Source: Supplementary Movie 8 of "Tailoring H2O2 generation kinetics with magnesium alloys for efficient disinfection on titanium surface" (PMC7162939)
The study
The authors connect magnesium alloys to titanium so that hydrogen peroxide forms near the titanium surface, as a way of killing bacteria. They test different alloys on E. coli and on zebrafish embryos, the latter to check for toxicity.

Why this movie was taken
It belongs to a set on heart function (a control and three alloys: Mg-3wt%Zn, pure Mg, Mg-3wt%Ca). From the listed order this should be the Mg-3wt%Zn embryo; the order is not labelled in the frames, and it is unclear whether titanium was attached in this set, since a second set is listed separately with Ti. The embryo is Tg(cmlc2:EGFP) at 72 hours post-fertilization; green marks cardiac tissue, so the green structure is the heart. According to the methods, embryos were exposed to Ti-Mg alloys for 2 h from 6 hours post-fertilization. Single fluorescence view, 320 by 240 pixels, 131 frames (about 83 distinct). Frame interval, playback speed and scale are not given.

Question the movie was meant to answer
How does the heart look and beat in an embryo that was incubated with this alloy?

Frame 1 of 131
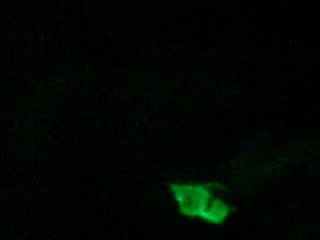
The heart of a three-day zebrafish embryo is a two-chambered pump. Blood enters the thin-walled atrium, crosses the atrioventricular canal into the thicker ventricle, and leaves through the outflow tract. In zebrafish generally, pacemaker cells at the inflow start each beat; the impulse crosses the atrium through gap junctions, slows at the canal so the ventricle can fill, then triggers ventricular contraction. The cmlc2 promoter is active in cardiomyocytes, so EGFP outlines the muscle of both chambers but does not report calcium, voltage or blood.

The experiment asks whether early alloy exposure left lasting damage. Two hours from 6 hpf falls in gastrulation, before a heart exists, so magnesium ions, higher pH, hydrogen or peroxide would have acted on cardiac precursors; a defect now could appear as an unlooped tube, stretched or shrunken chambers, or a slow or irregular beat.

Here, the embryo has built a compact heart with two lobes set side by side, separated by a cleft and joined by a bright bridge, probably near the atrioventricular canal. Chamber formation and at least some looping have therefore occurred. The larger lobe looks more expanded than the smaller, but one frame cannot securely identify atrium and ventricle, or show their phase or rhythm.

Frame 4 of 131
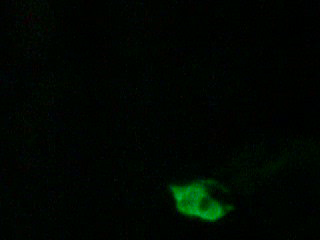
The heart is beating: the larger lobe shortens, then begins to widen again. Its cardiomyocytes pull the wall inward over the first two frames, leaving a wider dark space beneath the thin arched band of muscle, and by the current frame the wall has moved back toward that band. While the wall shortens, EGFP becomes about 5% brighter per unit of muscle but its total stays the same, as expected when a thickening wall packs the same labelled cytoplasm into a smaller area, though focus could contribute. The larger fall in brightness at the current frame dims the whole heart alike and is a recording change, so it does not report relaxation.

The smaller lobe is drawn toward the larger one, probably because contraction tugs on the shared junction. The arch bows outward as the larger lobe shrinks, so it may be thin atrial wall filling while the ventricle empties; motion through the focal plane could look similar. The cleft has become a rounded, nearly enclosed dark space, so it may be lumen rather than a gap between chambers.

The muscle can therefore contract and relax after the exposure, but one partial cycle without timing gives neither rate nor rhythm.

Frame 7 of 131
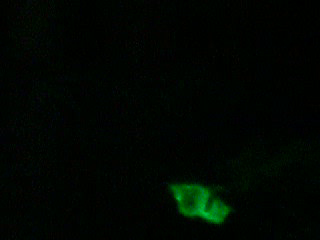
The larger lobe is now relaxing and refilling, probably from a thin chamber bounded by the arch. The larger lobe's centre darkens as its muscle stays visible as a bright rim, which fits blood, unlabelled here, pushing the walls apart around a widening lumen. Over the same interval the thin arch beside it drops from view, nearly all of it by the next frame, and the dark space between the lobes first opens wide and then narrows to a slit.

This reciprocal change strengthens the reading of larger lobe as ventricle and arch as stretched atrial wall, pulled inward as the atrium contracts. The smaller lobe does not behave like an emptying chamber: it stays bright and swings outward without visibly shrinking, so it may be muscle of the ventricle or of the canal. The arch could instead have left the focal plane. The dark space that opens as the arch pulls in could be the canal letting blood through, or a gap squeezed shut by the swelling ventricle.

If the reading holds, impulses still pass between chambers in order, though one beat cannot show that conduction is consistently normal.

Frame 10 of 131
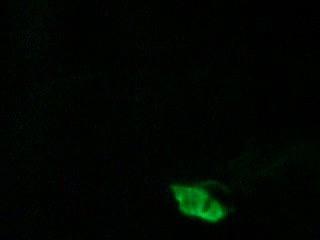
The larger lobe, the probable ventricle, has started a second contraction. Its wall beside the cleft moves inward and the dark centre fills in with signal, as expected when shortening cardiomyocytes thicken and squeeze blood from the lumen. The thin arch returns early in this contraction and then extends further around a widening dark space, repeating its behaviour in the first beat. That recurrence makes it likely that the arch is atrial wall, refilling from the veins while the ventricle empties, although ventricular motion could also carry it into focus.

The smaller lobe does not expand as a filling atrium should. It rounds up, stays bright, and its outer end is drawn toward the larger lobe. That supports thick muscle near the canal, or part of the ventricle.

Contraction has recurred after relaxation, but two beats without timing cannot establish rate or regularity.

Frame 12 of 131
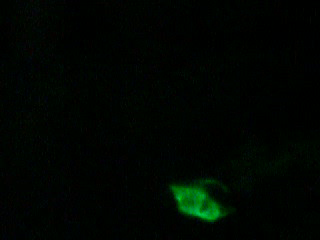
The heart is continuing its second contraction, and the two bright lobes are shortening as one body. The smaller lobe's outer end is pulled toward the larger lobe, while the larger lobe's far, pointed end stays almost still, perhaps because it is tethered at the outflow tract. The dark gap between them is again small, rounded and nearly enclosed by muscle, as in the first beat, which fits a narrowing lumen or a fold in the wall.

Meanwhile the thin arch brightens and bows further outward, and a faint strand of muscle lengthens from the smaller lobe's outer end. Arch and strand could be opposite walls of one thin chamber around the widening dark space, as expected if the atrium fills with unlabelled blood while the ventricle empties. Ventricular shortening could also drag these walls into focus.

Moving with the larger lobe in this way, the smaller lobe again looks like ventricle or canal muscle rather than atrium.

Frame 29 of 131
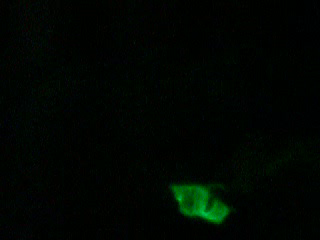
The heart keeps repeating the same ordered beat: the ventricle shortens while the probable atrium fills, then the atrium empties and the ventricle refills. The thin arch and faint strand stay extended through the contraction, then pull in abruptly as the dark cleft widens. Only after that does the larger lobe reach its fullest, with a dark centre and bright rim. This order fits atrial systole topping up the ventricle, so impulses probably still travel from atrium to ventricle with a delay, though out-of-plane wall motion could produce part of the effect.

The smaller lobe moves outward as the larger one relaxes and is drawn back as it contracts, further supporting ventricular or canal muscle rather than the main atrial chamber.

The contracted shape seen earlier returns almost exactly, and the current frame shows the relaxed heart with the arch starting to reappear. The chambers show no progressive stretching, weakening or missed atrial filling here. The rate remains unknown without timing, and whether this beat is normal needs the control embryo.

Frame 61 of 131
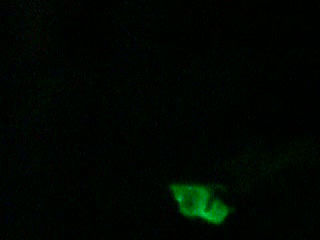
The heart is sustaining the same two-chamber beat, with no visible change in chamber size, wall shape or contraction pattern. Its relaxed form now closely matches the one seen three or so beats earlier. Similar relaxed phases recur about every 11 frames, which suggests a fairly even rhythm, although repeated frames make this spacing coarse and it cannot give a rate.

The latest cycle also helps identify the chambers. The arch, probably atrial wall, stays stretched while the ventricle is contracted, then pulls in quickly as the ventricle starts to widen. The ventricle reaches its dark-centred, full state as the arch disappears. The arch then begins to reappear while the ventricle is still broad, so ventricular shortening alone is unlikely to be dragging it into view. More probably, atrial muscle relaxes first, during the conduction delay at the canal, though focus shifts could still contribute.

Contraction and atrium-to-ventricle coupling thus appear to persist after the alloy exposure; blood flow and subtler defects remain untested.

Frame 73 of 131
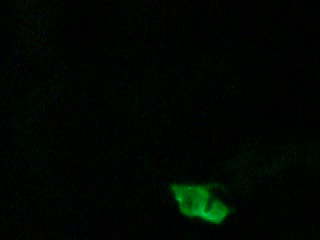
The heart has completed about one more ordinary beat, with chamber size, wall shape and excursion unchanged. The current frame catches it just after fullest ventricular filling, slightly later in the beat than the previous one: the arch is more extended and the ventricle's dark centre is closing as its muscle begins to shorten. Twelve frames for slightly over one beat agrees with the earlier spacing of about 11.

The probable atrium fills gradually and empties quickly. Its arch bows outward throughout ventricular shortening, then sinks and disappears within about three frames. The two sides do not move together: the faint strand beyond the smaller lobe gathers into a short, bright point while a remnant of the arch is still in view, and the arch goes next. Staggered shortening supports arch and strand as walls of one atrium crossed by a contraction wave, although a focal shift or the outward swing of the smaller lobe could mimic this.

The cleft is widest as the strand gathers, before the ventricle's centre has reached its darkest, and narrows to a slit as the ventricle fills. It may be a canal opened by passing blood, but without labelled blood it could equally be a gap outside the chambers.

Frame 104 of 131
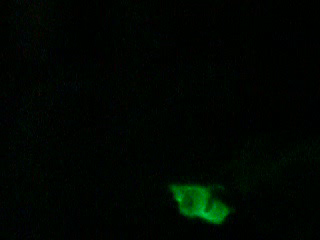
The heart is still cycling in the same order about three beats later, with no visible stretching, weakening or change in contraction pattern. The current frame shows the ventricle near its fullest, with a dark centre and only a short piece of arch back in view, slightly earlier in the beat than before. The latest beat again spans about 11 frames, as do the others in this interval, so the rhythm looks steady.

This beat catches the probable atrium midway through emptying. The arch is first shorter and lies closer to the ventricle, while the strand gathers into a point and the cleft opens wide; the ventricle's centre has barely begun to darken. Over the next step the arch disappears and the centre darkens almost completely, so the ventricle expands as the atrium empties. The intermediate position of the arch favours atrial wall moving inward over a simple loss of focus. Emptying takes two or three frames and refilling most of the rest, as expected if active muscle shortening drives the former and venous return the latter.

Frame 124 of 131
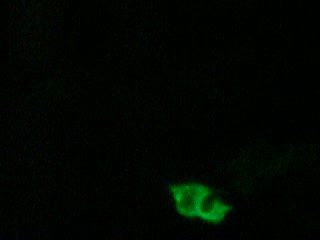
The heart is now at the emptying phase of the probable atrium, after a little under two more beats, with chamber size, wall shape and excursion unchanged. The arch has gone from view, the strand has gathered into a short point, the ventricle's centre is dark, and the cleft is near its widest. Nearly the same configuration occurred 11 frames earlier, so the coarse spacing of beats has held through this recording.

This beat shows the staggered atrial emptying again: the strand shortens and thickens while the arch is still bowed out, and the arch pulls in next. A contraction wave crossing the atrium from the strand side, perhaps nearer the inflow, would do this, though uneven focus could too. The cleft also starts opening before the arch disappears, at a moment when the ventricle's centre is still as bright as in full contraction. The opening therefore probably goes with the start of atrial contraction or the release of muscle around the cleft, ahead of relaxation of the main ventricular wall.

The embryo thus shows sustained, coordinated beating, without visible deterioration; rate and pumping output remain unmeasured.

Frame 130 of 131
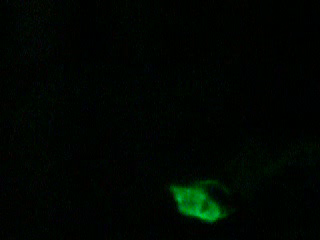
The heart has passed from atrial emptying into ventricular contraction, with the probable atrium refilling as the ventricle shortens. The cleft narrows first, while the ventricle's centre is still dark; only afterwards does that centre fill with EGFP signal as the wall thickens. If the cleft is the canal, early shortening of its muscle could close it and help limit backflow, but swelling of the filled ventricle could also press it shut. In other zebrafish at about this age a newly formed valve leaflet opens during atrial contraction and closes while the atrium fills (PMC8794269); this timing would fit, but no leaflet is labelled here.

The arch and strand return while the ventricle is still broad, then lengthen on opposite sides of a widening dark space. Their shared recovery supports two walls of one relaxing atrium, though focus may contribute.

The movie therefore ends mid-beat with chamber alternation intact. Contraction and probable atrium-to-ventricle conduction survive the early exposure in this embryo, with no obvious collapse, gross dilation or arrest. One embryo, without a time scale or control alongside, cannot exclude altered rate, weaker output or milder toxicity.

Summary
The embryo's heart works as a two-chamber pump in which atrial muscle empties into the ventricle, and the ventricle contracts while the atrium refills. EGFP made under the cmlc2 promoter shows the muscle walls, not blood or electrical activity. The larger lobe is probably ventricle, the arch and strand opposite walls of a thin atrium, and the smaller lobe ventricular or canal muscle. In frames 1, 29 and 104 the ventricle is relaxed, with a dark centre and little arch. In frames 10 and 130 it is shortening, its centre filling with wall signal while the arch bows out.

Each beat follows the same order. The cleft opens and the strand gathers into a point; the arch then pulls in and the ventricle's centre darkens; the cleft closes; the arch returns; and the ventricle shortens slowly over about half the cycle. The atrium empties in about a fifth of it. Twelve ventricular fillings follow one another about 10.7 frames (6.7 distinct images) apart, with no beat missed and no fading of the excursion between the first and last four beats. The fall in overall brightness after frame 3 is a recording change, present in the untreated embryos' movies too. No clock is given, so times are frame counts only.

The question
Partly answered. The heart has two chambers that appear to lie side by side, as expected after looping, and it shows no obvious collapse or gross dilation. It beats with alternating chambers and a regular rhythm: intervals range from 6.5 to 6.9 distinct images, a spread of about 2%, small enough for image sampling to account for much or all of it. Untreated embryos from the same paper support a normal pattern. One (Movie 11) shows the same thin arch, which vanishes as the ventricle's centre darkens, and a dark opening that widens and then narrows to a slit; another (Movie 7) shows the same opening and filling. The treated heart's labelled outline is no larger than theirs, and its fractional change in area is similar, though both depend on orientation, brightness and magnification. Three untreated embryos take roughly 4.7 to 7.2 distinct images per beat, so this heart falls within their range if all were recorded at the same speed, which is not stated. Absolute heart rate, output, blood flow and pericardial swelling cannot be judged. With one embryo and no scale, "not toxic to the heart" is too strong, and the alloy's identity is inferred from listing order.

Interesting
First, almost all of the ventricle's visible expansion coincides with the arch pulling in, with little sign of earlier filling. The ventricle may depend strongly on atrial contraction. I am fairly sure of the overlap but unsure of its cause, because a single focal plane could hide earlier filling; fast light-sheet imaging with labelled red cells would test it.

Second, when all beats are pooled, the strand thickens about a tenth of a cycle before the arch pulls in. A contraction wave might cross the atrium from the inflow side. The order is fairly secure, but uneven focus or the swing of the smaller lobe could produce it, so confidence in a wave is low. Calcium or voltage mapping would show the direction, and comparison with controls would reveal any conduction delay.

Third, the cleft opens while the ventricle's centre is still contracted and closes before that centre fills in, beat after beat. In the untreated embryos the matching opening looks like a ring seen end-on, so it is plausibly the atrioventricular canal with muscle around it, but a fold outside the lumen is not excluded. Confidence is moderate for the timing and low for the identity; an endocardial reporter, chamber-specific myosin staining and flow imaging would settle it.

